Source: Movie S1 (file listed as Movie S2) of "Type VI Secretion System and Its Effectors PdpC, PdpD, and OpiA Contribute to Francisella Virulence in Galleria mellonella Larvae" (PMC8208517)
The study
The authors infect Galleria mellonella larvae with Francisella tularensis subsp. novicida to test what its type VI secretion system (T6SS), a contractile nanomachine, and its known or suspected effectors do in virulence.

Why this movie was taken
To compare the T6SS in the strains used. Live U112 bacteria carry IglA-sfGFP (green), a tagged T6SS sheath component, over phase contrast (grey). They sat on PBS-agarose pads at 37°C for 1 h, then were imaged at 30°C every 30 s for 5 min. Clips of the parental strain and 16 deletion mutants (pdpB, a membrane complex component; clpB; pdpC, pdpD, anmK, opiA, opiB1-3, single or combined) play one after another. The label gives the genotype and a number, probably the field of view (1 or 2); the clock runs 0 to 300 s per clip. Field about 39 by 26 µm; scale bar probably 5 µm.

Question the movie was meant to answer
How is IglA-sfGFP distributed in the cells of each strain, and does it change over 5 min?

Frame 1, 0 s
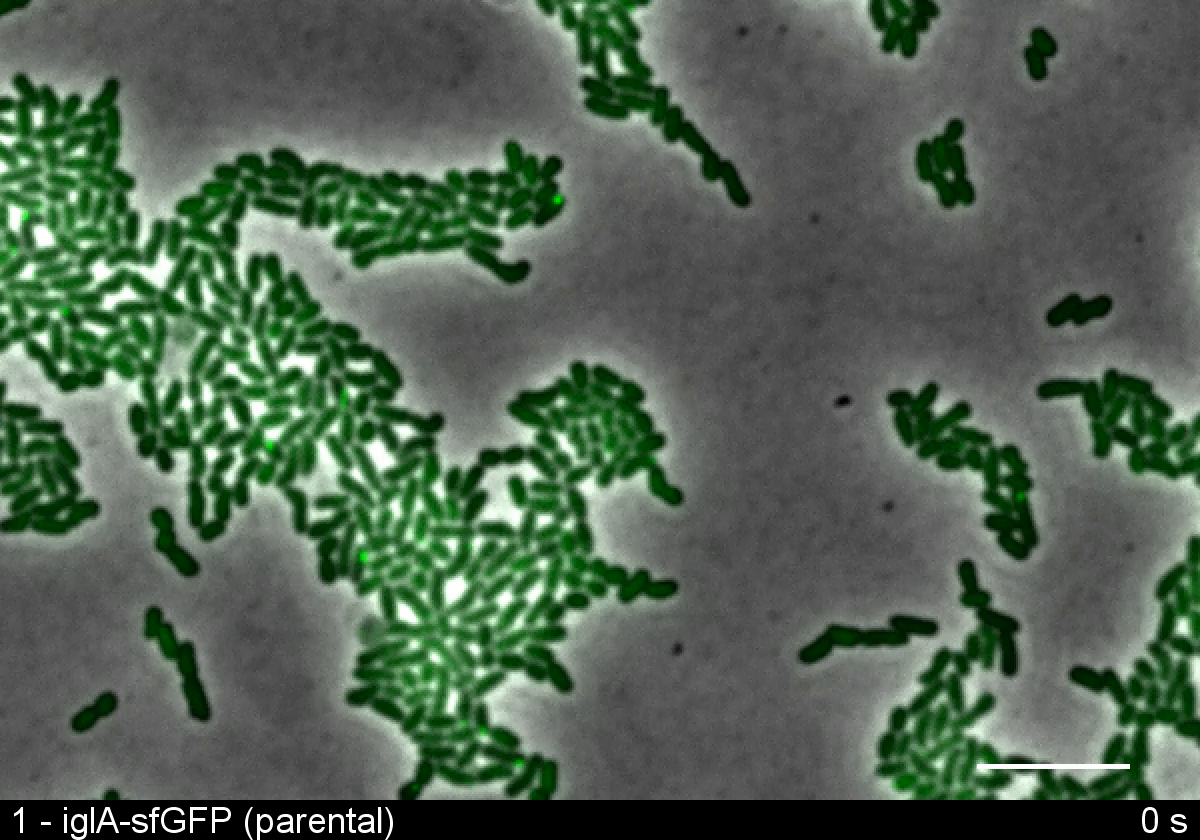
These Francisella novicida cells carry a type VI secretion system, which they use in a host cell to escape the phagosome and reach the cytosol. From other work, a membrane complex that includes PdpB anchors a baseplate. IglA and IglB then polymerise from it into a cytoplasmic sheath around an inner tube. The sheath contracts within a fraction of a second and drives tube and effectors out, and ClpB then unfolds the spent sheath so its subunits can be reused. IglA-sfGFP therefore reports free subunits as a diffuse glow and assembled sheath as a bright focus or rod. The deletions will test which parts this cycle needs: anchor, recycling ATPase, or the candidate effectors.

In this parental strain, nearly all the sheath protein is now in the soluble pool: hundreds of short rods, in clusters and chains, glow evenly along their length. The brighter look of packed clusters may partly reflect the phase halo between cells. Only about ten cells hold a compact focus, several apparently near a pole or cell edge, and one focus looks elongated. So a few cells have built sheaths without any host cell present. One time point cannot show whether these are extending, poised or already contracted.

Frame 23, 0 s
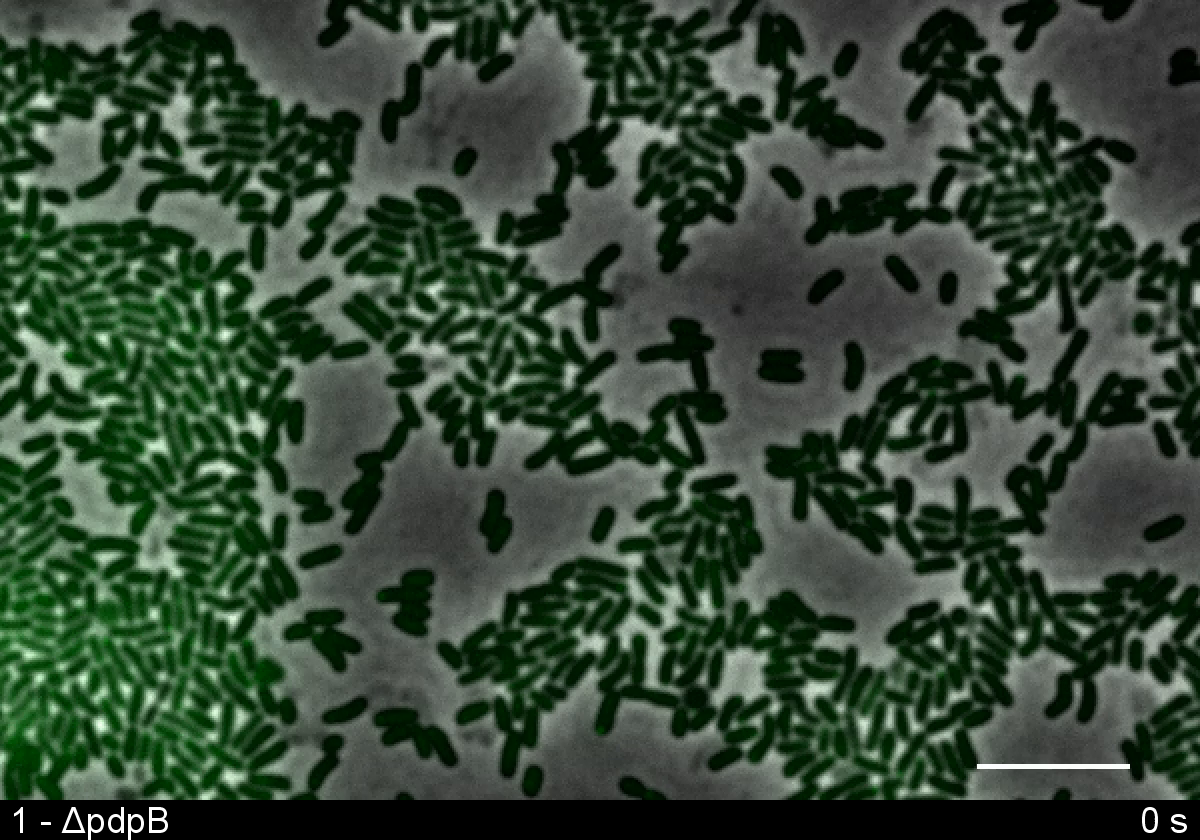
Parental cells build, contract and dismantle sheaths within minutes, so their T6SS is actively cycling. One cell of an isolated pair glowed evenly at 0 s, gained a spot by 60 to 90 s and held an elongated IglA-sfGFP rod by 120 s that lasted to 210 s. Meanwhile the rest of its cytoplasm dimmed by roughly 60% while the cell's total signal stayed about constant, so a single sheath can draw in much of the soluble IglA. By 240 s the rod was about a third shorter and brighter, as expected from contraction between two frames. Its partner had gained a focus by 270 s. A cell at a cluster edge ran the same sequence, with a rod at 180 s, a shorter and brighter body at 210 s and a small fading spot by 300 s. Elsewhere foci vanished, including one at the end of a chain by 120 s. The second parental field shows similar turnover.

The ΔpdpB cells now on view still make IglA, but it stays diffuse, with no clear sheath apart from perhaps one faint spot. That fits sheath assembly needing the membrane anchor, though later times must confirm it. Their dimmer, uneven glow may reflect display scaling or background rather than lower expression.

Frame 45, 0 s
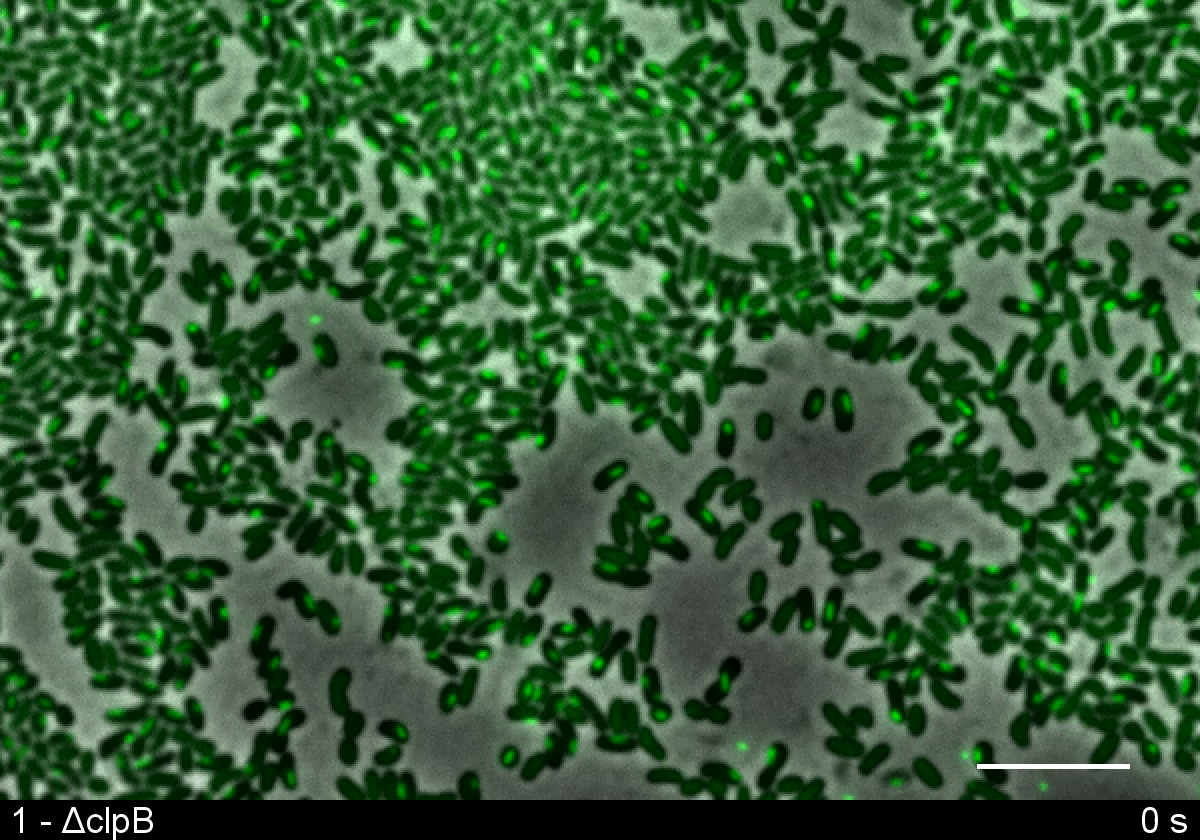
Without PdpB, the cells cannot build sheaths that this imaging can detect. In both ΔpdpB fields IglA-sfGFP stayed diffuse through 210 s and no rod or lasting focus appeared, whereas parental cells turned sheaths over in that time. This supports the earlier reading: the subunits are present, but without a complete membrane complex they probably have no site from which to polymerise.

The ΔclpB cells now on view show the opposite: a large share hold a bright, compact focus, often near a pole. Assembly therefore does not need ClpB. The foci are probably contracted sheaths left undismantled after firing, though ClpB is also a general disaggregase, so some could be misfolded IglA aggregates. Whether they persist over the coming minutes will test for lost recycling. The remaining cytoplasmic glow suggests that soluble IglA is not exhausted. A few foci lie outside any visible cell, perhaps released by lysis. Many cells also look shorter and rounder than ΔpdpB cells, possibly from stress.

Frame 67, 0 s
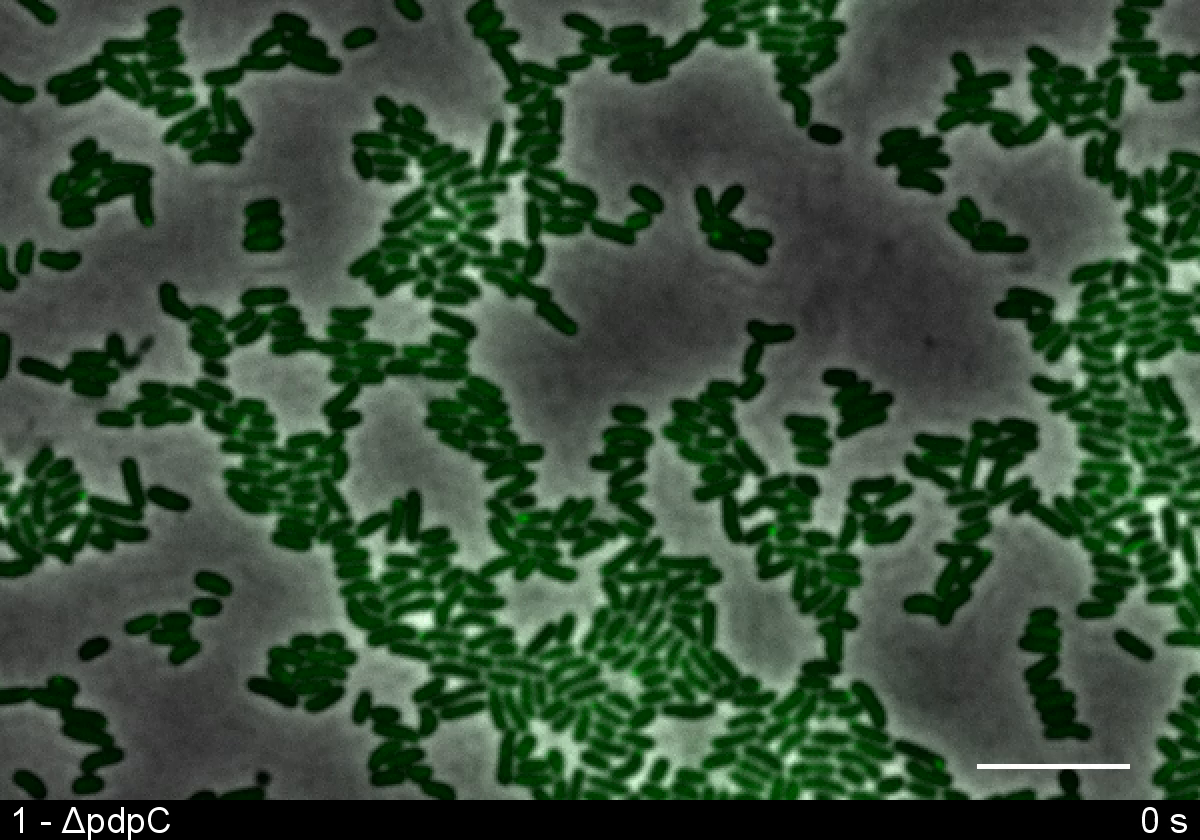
Without ClpB, cells still build and contract sheaths but do not take them apart. In both ΔclpB fields, nearly every IglA-sfGFP focus stays in the same cell from 0 to 300 s, at most shifting a little inside it, while several new ones appear. The clearest is a cell beside a gap in the second field. It gained a spot at one pole by 60 s, which grew into a rod about 0.8 µm long by 180 s. At 210 s the structure was shorter, about 0.5 µm, and brighter, and it then stayed unchanged to 300 s. A second cell did much the same by 240 s. This is extension followed by contraction, so ClpB acts after firing, in recycling. Other work agrees, but also found some static foci in cells lacking both ClpB and PdpB [PMC5481754], so some of the foci here could be aggregates rather than spent sheaths. Foci outside intact cells also persist, so these structures are stable without a living cytoplasm.

The ΔpdpC cells now on view look parental again: regular rods with diffuse IglA, and only a handful with a focus, one of them elongated. Cells therefore seem able to start a sheath without PdpC, as expected if it is cargo delivered by the machine rather than a structural part. Whether these sheaths also disassemble must come from later times.

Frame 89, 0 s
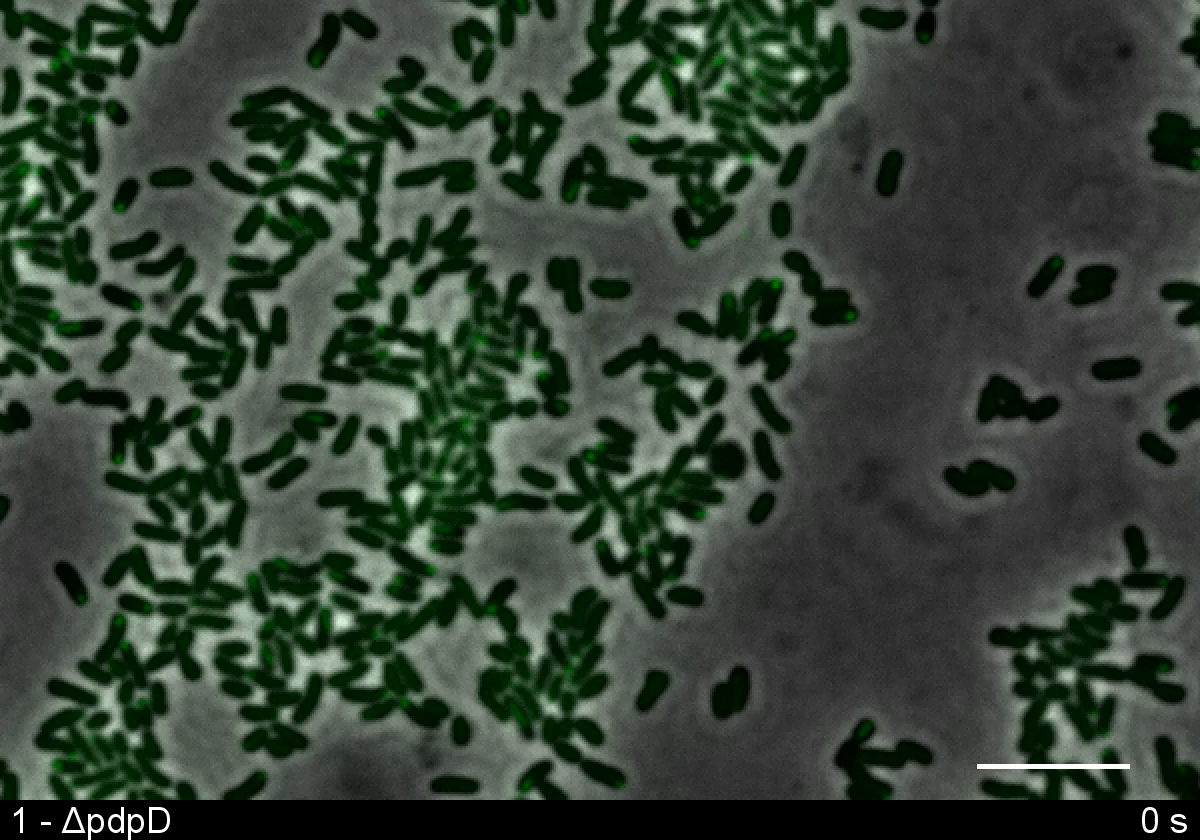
Without PdpC, cells still cycle their sheaths, so this effector is needed neither to build the machine nor to recycle it. In the first field, one packed cell held a long IglA-sfGFP rod from 0 to 90 s. At 120 s the rod was about half as long and clearly brighter, as expected from contraction, and it then shrank to a small spot that was gone by 300 s. A cell at the lower cluster's edge ran the same sequence: its structure lengthened until 120 s, was compact and bright at 150 s and had faded by 300 s. Contraction thus fits between two frames, while dismantling takes two to three minutes. In the second field, an elongated structure in a small group became compact by 30 s and was gone by 180 s, while another cell gained a polar focus by 120 s that was bright at 210 s. One focus beside an isolated cell persisted throughout, so not every structure turns over in that time. Turning over sheaths does not show that the remaining effectors are delivered.

The ΔpdpD cells now on view can also assemble IglA: many hold small foci, often polar, against a dim cytoplasm. Foci look commoner than in ΔpdpC, as if more cells had sheaths assembled or lingering after contraction, although dimmer soluble signal or display scaling could make them stand out. Whether they disappear will separate active cycling from the persistence seen without ClpB.

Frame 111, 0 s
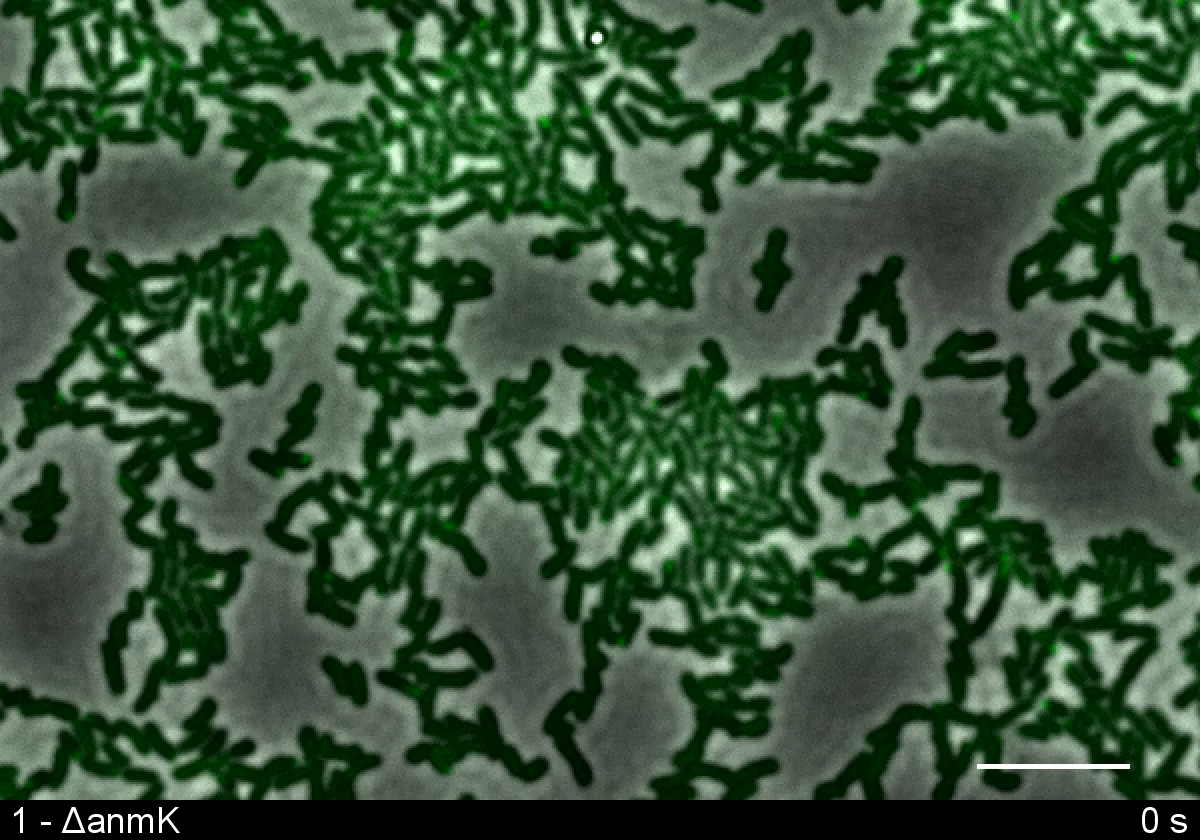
Without PdpD, cells still cycle their sheaths: their IglA-sfGFP foci came and went, unlike the stable ones in ΔclpB. In the second field, several foci among crowded cells were gone by 120 s, while other cells had gained one by 120 or 210 s. More than half of the foci present at 0 s had faded by 300 s, against very few in ΔclpB, so the many foci do not reflect a general recycling block. The few that lasted are probably sheaths that were still growing or slow to be dismantled. Both fields show many foci, so they may mean more frequent assembly or longer-lived sheaths, though display scaling could still contribute and an earlier study found no significant change in ΔpdpD sheath dynamics [PMC5481754].

The ΔanmK cells now on view keep most IglA diffuse, with only scattered foci, closer to parental than to ΔpdpD. A spot in one small, isolated group and a few in clusters suggest that assembly can start without AnmK. AnmK resembles a kinase that recycles cell-wall sugars in other bacteria, so a structural role in the sheath seems unlikely. The chains probably do not reflect its loss, as parental cells formed them too. Turnover remains to be seen.

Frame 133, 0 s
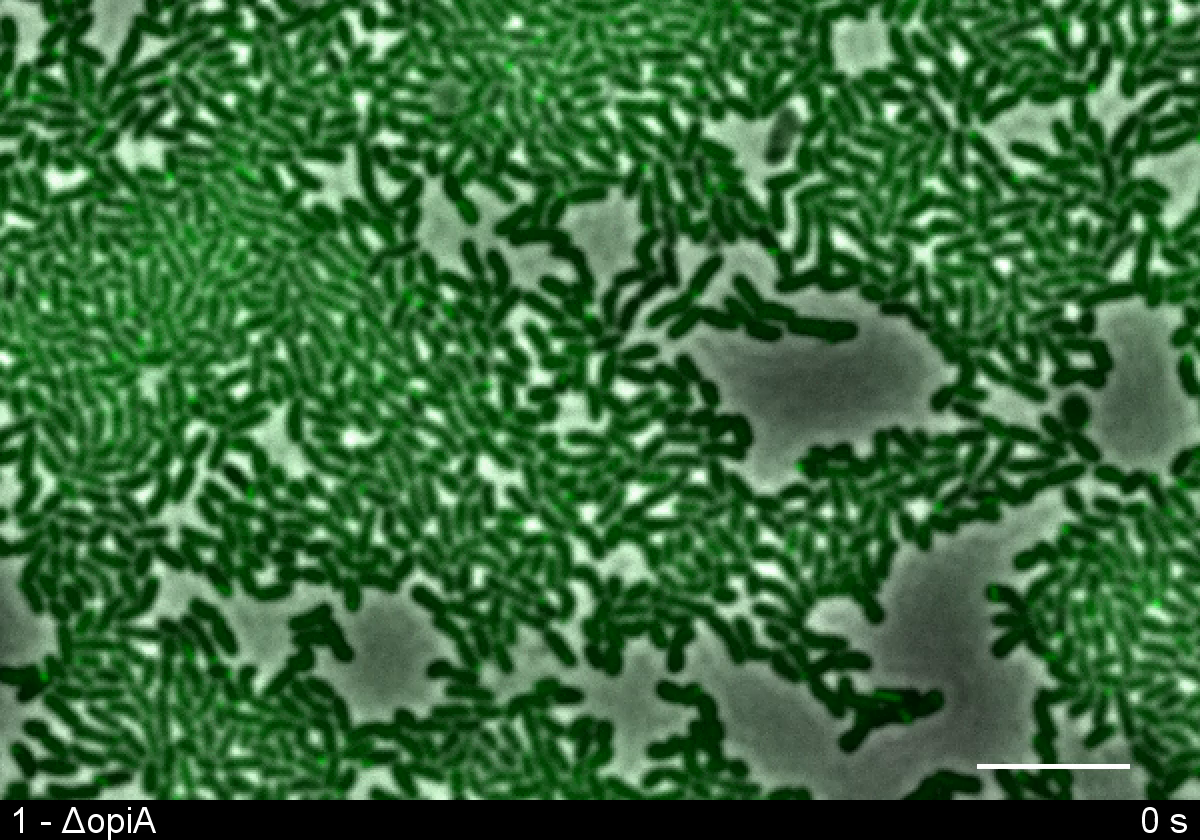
Without AnmK, cells still assemble sheaths and take them apart, so AnmK is not required for the cycle. In the first field, a small cluster with only diffuse IglA-sfGFP at 0 s gained a focus by 120 s and showed spots at a different place by 210 s. Nearby, a focus at the edge of a packed group faded over the same time, and one in the large cluster lasted to 120 s but was no longer distinct at 210 s. Some foci in the second field persisted longer, as in the parental strain. This fits AnmK acting outside the machine's core.

The ΔopiA cells now on view also keep most IglA soluble, with scattered foci. One cell in a small group at the edge of an open area holds an elongated, sheath-like rod, so assembly does not need OpiA. From other work, OpiA is a secreted PI3-kinase that acts on the host phagosome, so normal sheaths would be expected. The crowding probably reflects how many cells were loaded. One pale cell with little IglA signal is probably dead.

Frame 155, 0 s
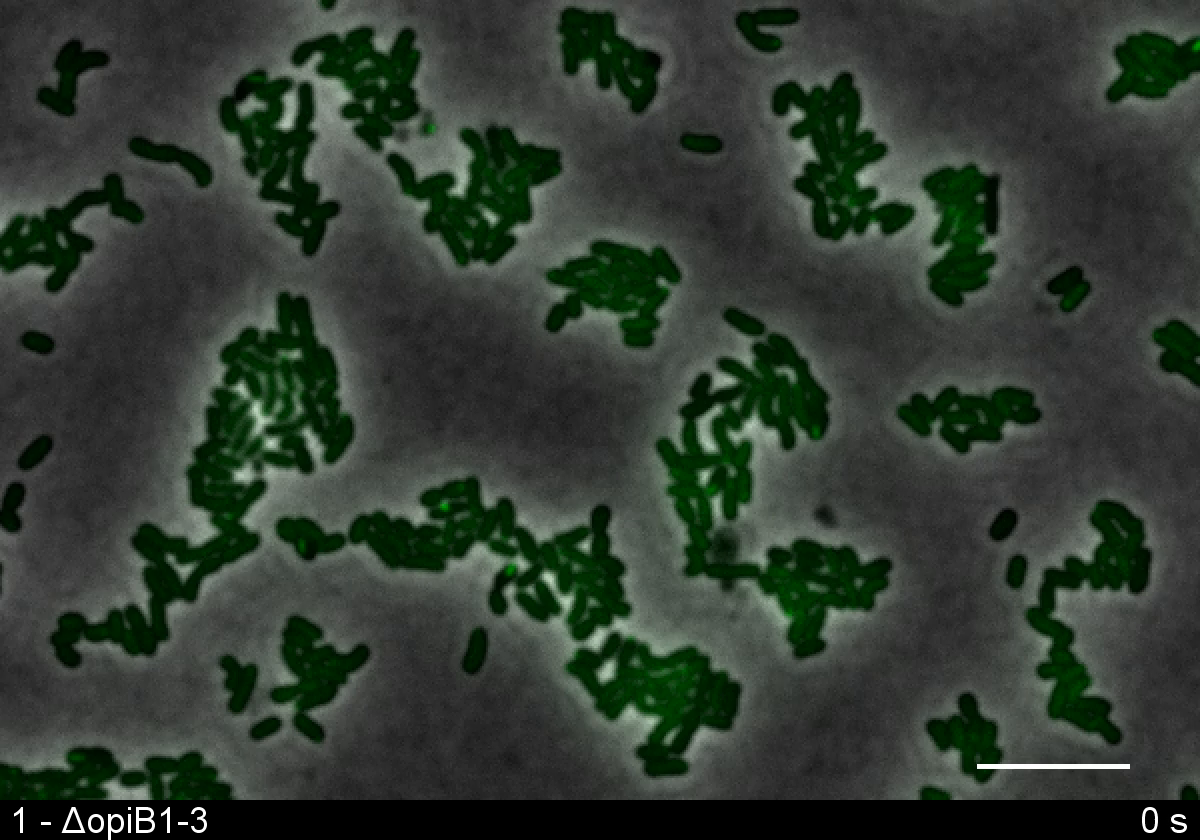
Without OpiA, cells still complete the sheath cycle, so this effector is needed neither to build the machine nor to dismantle it. In the first field, the elongated sheath in the small group was down to compact spots by 120 s and no longer distinct by 210 s, as expected if it contracted and was taken apart. A cell in the chain bordering the large open area glowed evenly at first, then darkened by 120 s and held a clear IglA-sfGFP focus by 210 s, again suggesting that one sheath recruits much of the soluble pool. Other foci persisted, as in parental cells.

The ΔopiB1-3 cells now on view lack all three OpiB proteins, reported elsewhere as T6SS-secreted effectors, yet several hold a focus against otherwise diffuse IglA. Assembly can therefore probably start without them, though turnover is untested. One spot beside a cluster lies in apparent cell remains, possibly sheath protein left after lysis. A few cells show almost no IglA signal, perhaps through low expression or loss of viability.

